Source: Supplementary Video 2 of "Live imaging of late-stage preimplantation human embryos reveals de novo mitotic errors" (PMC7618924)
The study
The authors introduce mRNA for a fluorescent nuclear label into mouse and human preimplantation embryos by electroporation, then film them by light-sheet microscopy to study cell division, chromosome segregation and the position of cells.

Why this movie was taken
It is part of the basic description of human embryo imaging. Early human blastocysts, donated after infertility treatment and cryopreserved at 5 days postfertilization, were thawed, electroporated with H2B-mCherry mRNA and filmed in culture. H2B-mCherry is a histone fusion that marks nuclear DNA and chromosomes; labelling is mosaic, so not all cells are marked. One panel, one fluorescence channel, shown on a black-red-yellow-white scale that appears to represent intensity. Stacks had 2 µm z-spacing; the caption does not say whether this is a projection. One image every 15 min for 46 h; the clock reads hh:min:sec. Scale bar 20 µm.

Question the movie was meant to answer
What can be seen of the labelled nuclei and of the embryo as a human blastocyst is kept in culture under the light-sheet microscope?

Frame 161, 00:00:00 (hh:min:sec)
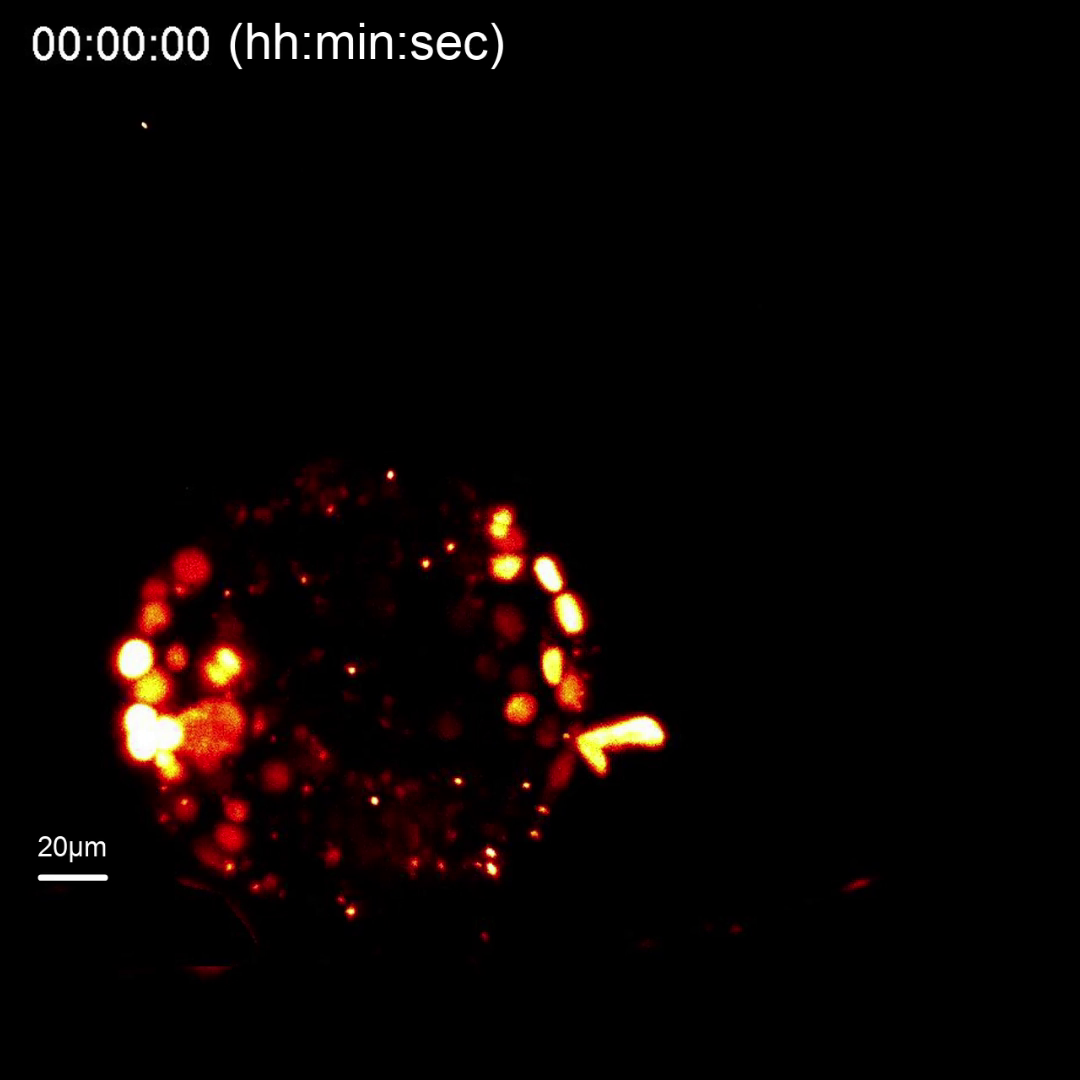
This is a human blastocyst, a fluid-filled sphere built from two cell groups. The trophectoderm, the outer epithelium that founds the placenta, pumps ions inward and water follows, which inflates the cavity against sealed tight junctions. The inner cell mass, at one side, gives rise to the embryo proper and the yolk sac. The embryo normally expands, thins its glycoprotein shell (the zona pellucida) and hatches. H2B-mCherry, translated from the electroporated mRNA, joins chromatin, so it can report nuclear position, mitosis and nuclear breakdown, but only in cells that took up mRNA. The movie asks how these nuclei and the embryo fare over 46 h.

The embryo is already cavitated: labelled nuclei lie around a rim about 135 µm across, with a largely dark interior. Several nuclei on one side are oval and lie along the rim, as expected for stretched trophectoderm. The crowded group opposite could include inner cell mass, but position alone cannot settle this. Brightness varies widely, probably reflecting unequal mRNA uptake. A broad, diffuse patch there may be a cell with H2B outside its chromatin, and the small specks may be nuclear fragments or reporter aggregates. A bright, bent body projects beyond the rim, perhaps cell material herniating through the unlabelled zona, or attached debris.

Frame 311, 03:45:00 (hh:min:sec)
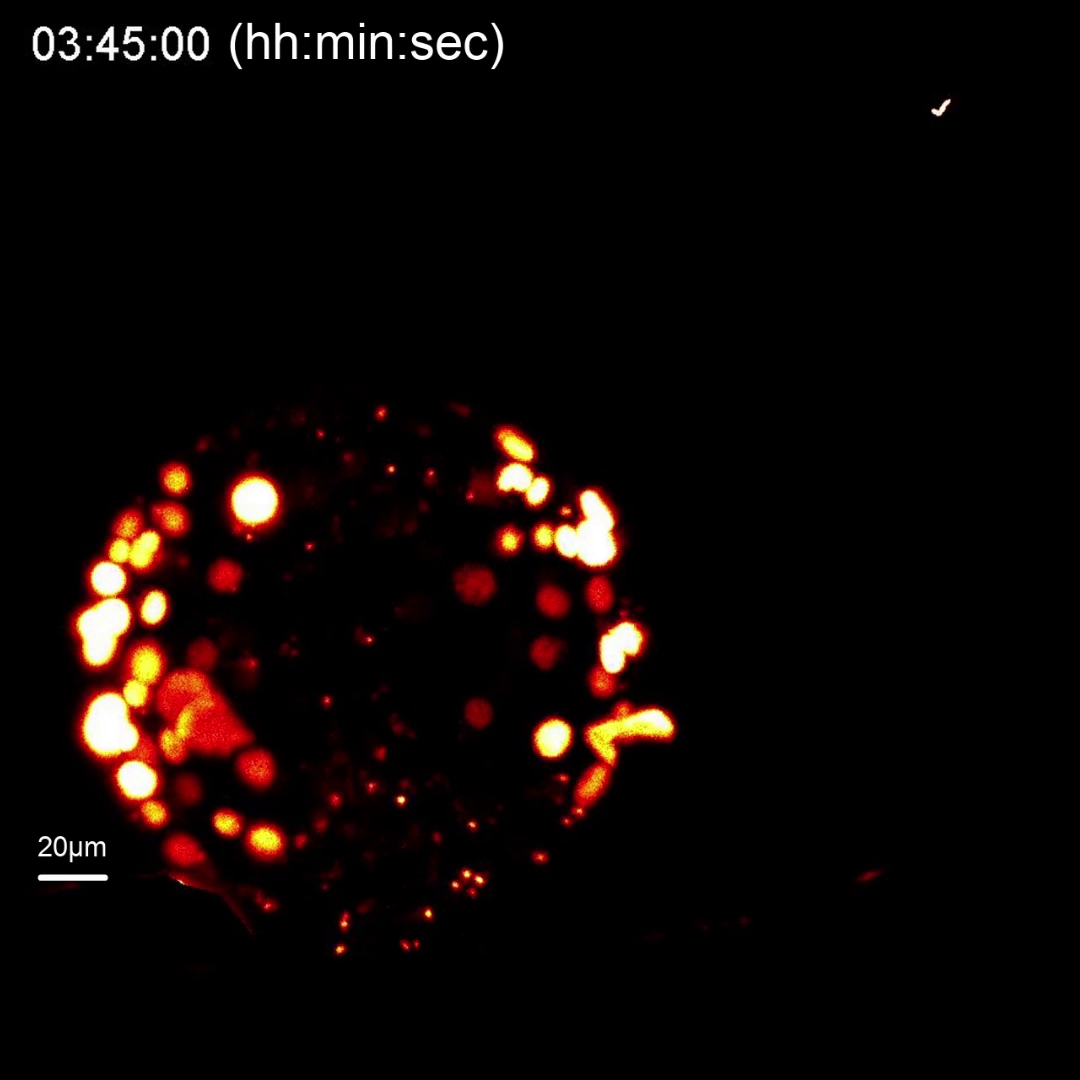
The blastocyst is expanding: its labelled rim widens steadily from about 135 to 160 µm, with no collapse, and the interior stays dark. If roughly spherical, it has gained about two-thirds in volume. Trophectoderm pumping with an intact seal is the likely cause, perhaps continuing recovery after thawing.

Reporter H2B accumulates at the same time. Many nuclei brighten and faint ones emerge, probably as the mRNA is translated and histone enters chromatin, so the rising count need not mean division. No unambiguous mitosis appears; paired nuclei could simply overlap.

One bright nucleus leaves the crowded side and shifts some 45 µm, mostly within the first 75 min, more than expansion alone explains; its cell may have migrated or been carried. The large diffuse cell-like patch persists and develops a brighter curved band, perhaps a fold or unevenly distributed reporter.

The bent body neither brightens nor keeps pace with the advancing rim, making debris likelier than herniation.

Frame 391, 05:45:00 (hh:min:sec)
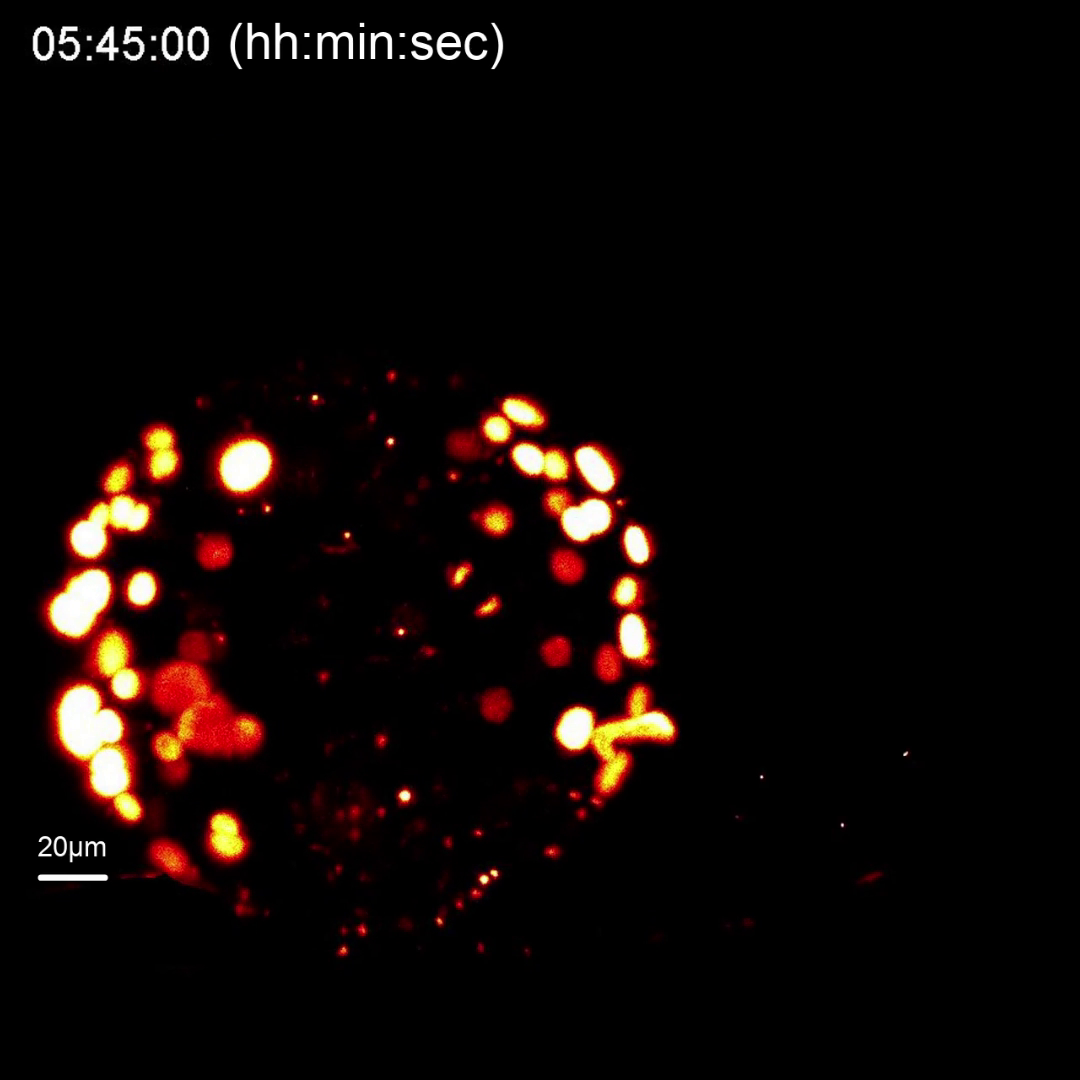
A labelled cell divides, the first clear mitosis in this movie. Its dim, round nucleus, well inside the rim, becomes irregular by 05:00 as the chromatin condenses, and is a compact, bright body by 05:15, consistent with prometaphase or metaphase. By 05:45 two short, roughly parallel chromatin bars lie about 12 µm apart, as in late anaphase or telophase. The brightening probably reflects packing of the same H2B into less volume. The spindle has therefore separated the sister chromatids within about 30 min. I see no lagging chromatin, but this resolution cannot exclude it. If this is a projection, the cell probably belongs to the trophectoderm wall in front of or behind the cavity.

The blastocyst keeps expanding, more slowly, to about 170 µm. Nuclei along the rim opposite the crowded side spread from clumps into a file of ovals, as expected if the trophectoderm is stretching. The diffuse patch persists, and a nucleus now abuts it. The bent body stays put as the rim advances, again favouring debris.

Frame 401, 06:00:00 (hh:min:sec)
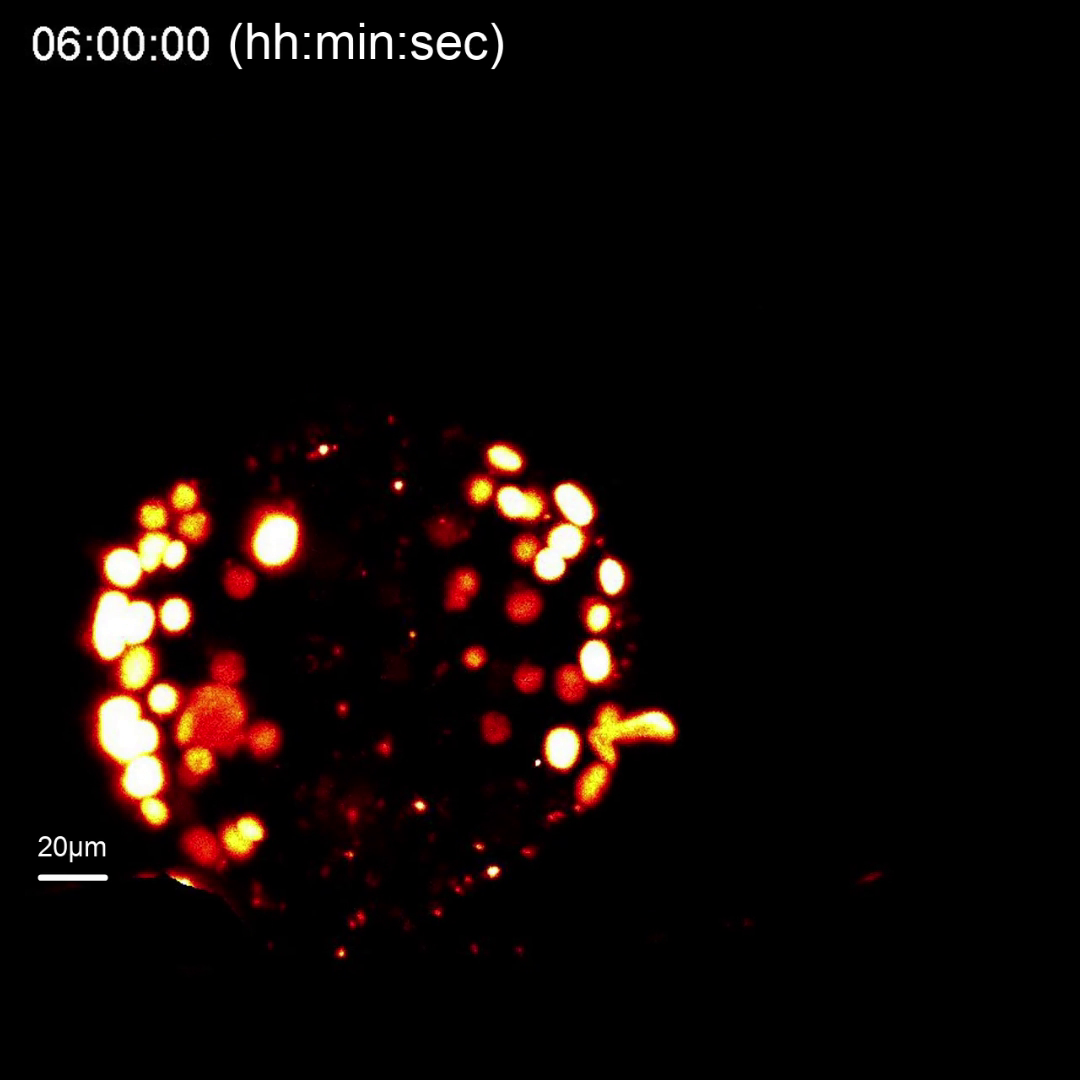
The blastocyst abruptly loses cavity volume. The labelled rim narrows from about 170 to 150 µm in one 15-min interval, undoing hours of expansion and, if the embryo is roughly spherical, losing about 30% of its volume. Nuclei on opposite sides move inward together, so the wall as a whole is shrinking. The cavity remains, so this is a partial collapse. Fluid probably escaped through a brief gap in the trophectoderm seal while the stretched wall recoiled, perhaps with actomyosin contraction. In mouse blastocysts, mitotic rounding can loosen junctions. The recent division is a possible trigger, but timing alone cannot show this.

The two chromatin bars are gone. Two rounder, dimmer nuclei near the expected positions are probably the daughters decondensing, though one overlaps a neighbour.

The diffuse patch's two lobes now superimpose, suggesting two bodies rather than the single cell I proposed. The bent body's outer tip stays put as the rim withdraws, so it is probably outside the epithelium, perhaps attached to the zona.

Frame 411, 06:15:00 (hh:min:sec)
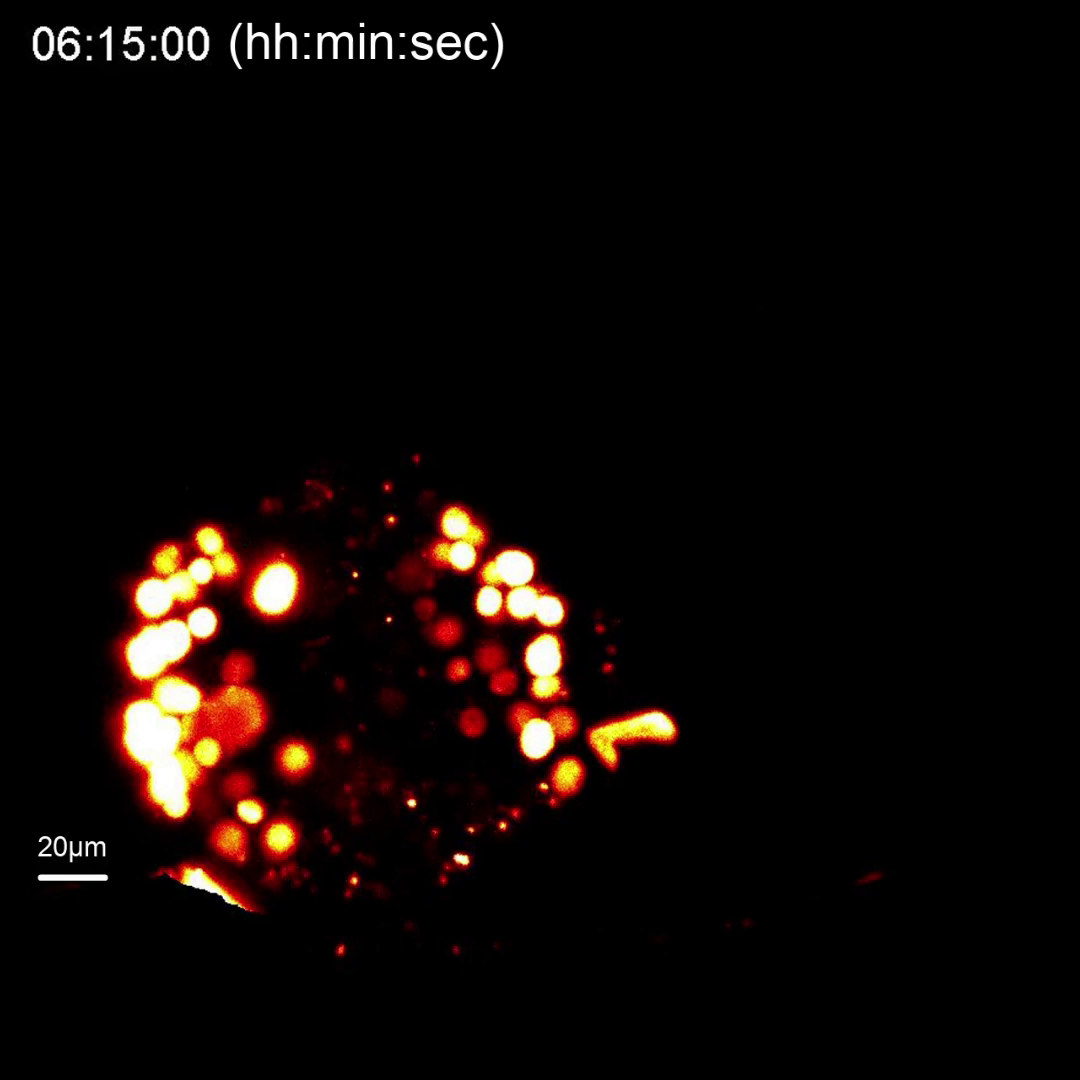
The blastocyst keeps collapsing, so the leak has not yet resealed or the wall is still contracting. The labelled rim narrows again, from about 150 to 127 µm, a further loss of roughly 40% if spherical. Since 05:45 the embryo has lost more than half its volume, and it is now slightly smaller than at the start. A dark cavity remains, so fluid loss is substantial but incomplete.

Trophectoderm nuclei opposite the crowded side change from stretched ovals to rounder bodies packed in clumps. Their cells are probably recoiling and thickening as cavity pressure falls. Labelled nuclei move inward without widespread fragmentation, which favours a hydraulic and mechanical event over mass cell death.

The bent body stays fixed while a clear gap opens between it and the rim, confirming that it lies outside the trophectoderm, with a few small specks also left behind. The zona, unlabelled, may hold them. The diffuse patch persists. I see no new mitosis.

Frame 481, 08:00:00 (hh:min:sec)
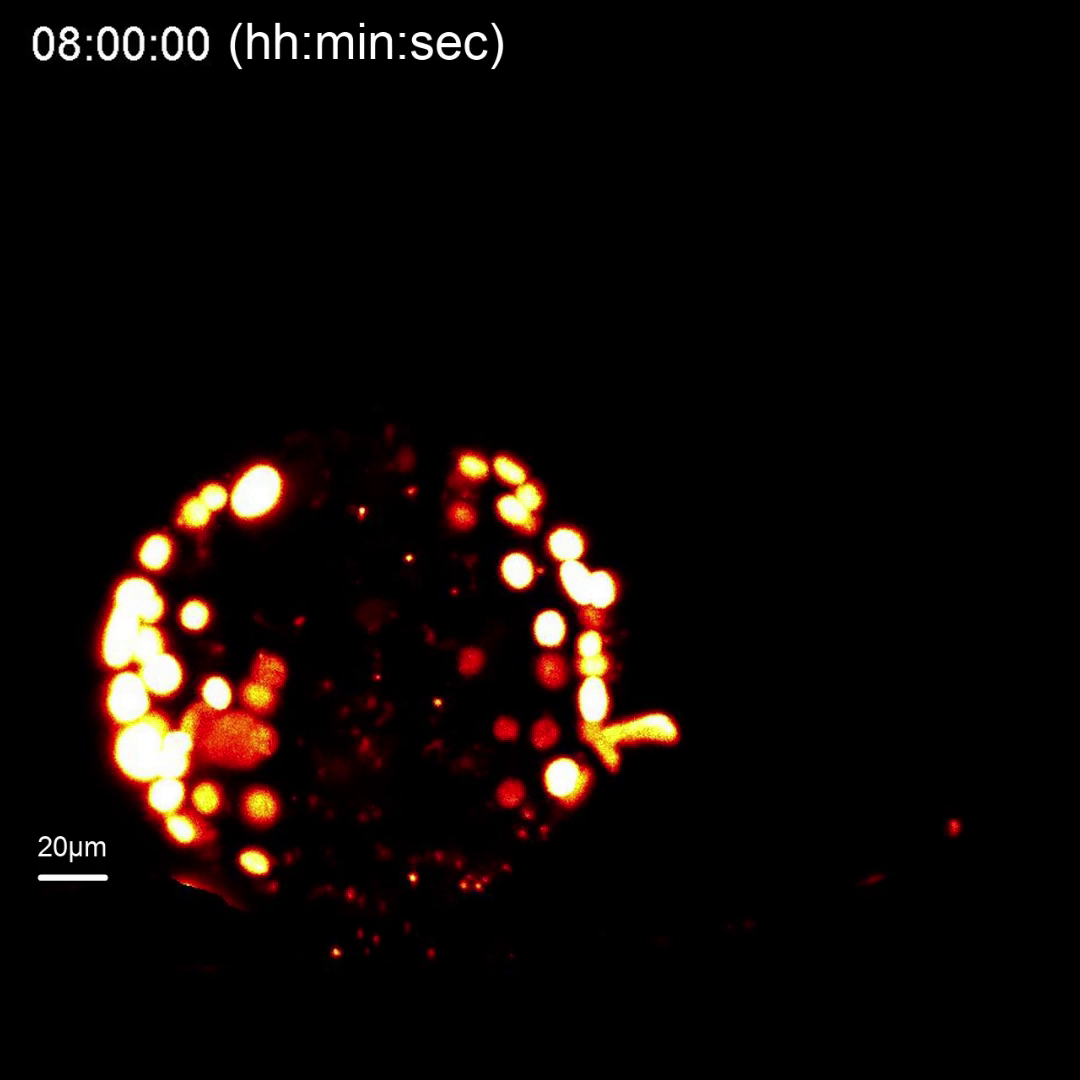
The blastocyst is refilling, so the trophectoderm must have resealed and resumed inflating the cavity, probably by renewed ion pumping with water following. The labelled rim stops shrinking by 06:30, widens slowly at first, then reaches about 148 µm, against 127 µm at the low point. If roughly spherical, the embryo has regained about 60% of its collapsed volume in 1 h 45 min, a faster gain than in its earlier expansion, but is still well below its 170 µm peak. This quick recovery supports a temporary leak over lasting epithelial damage.

The same wall nuclei stay bright and intact as they spread from clumps back into a file along the rim, consistent with their cells being restretched. I see no clear mitosis: a pair of nuclei near the diffuse patch overlaps and then separates again, probably by moving past each other.

The patch resolves into two lobes by 06:30, then they overlap again by 07:45, strengthening the two-body reading. The advancing rim meets the stationary bent body without displacing it.

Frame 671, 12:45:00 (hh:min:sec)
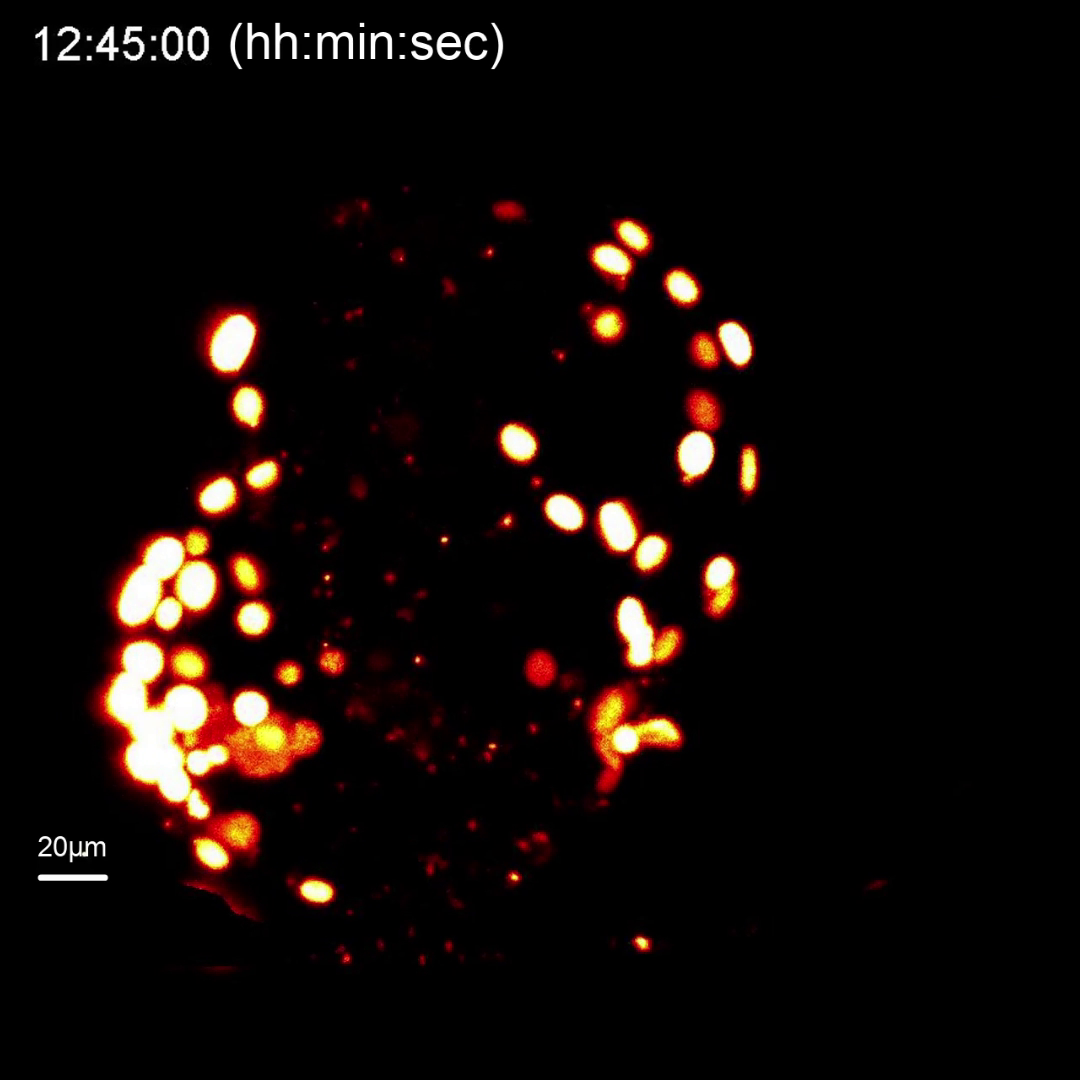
The blastocyst is now probably hatching: its trophectoderm bulges out beyond the contour that has confined it. Expansion turns lopsided from about 08:45. By 12:45 the leading nuclei have advanced about 70 µm away from the original sphere, whose width barely changes. By 11:15 the wall nuclei near the bent body split into two files, one following the old curve and one the swelling bulge, and a waist later appears opposite, giving a figure-eight outline. The unlabelled zona probably restrains the lower part while cavity pressure and continued pumping push the epithelium through an opening, natural or made beforehand. The bent body stays put, consistent with attachment to the zona. Wide nuclear spacing in the bulge suggests stretched cells.

A cell beside the diffuse patch completes a clear mitosis. Its chromatin condenses by 11:30, forms a plate at 11:45 and has split into two parallel halves by 12:00; the sister sets lie about 12 µm apart at 12:15 and are rounding into nuclei by 12:45. A speck beside the plate could be an unaligned chromosome or unrelated debris; I see no chromatin left between the separated sets.

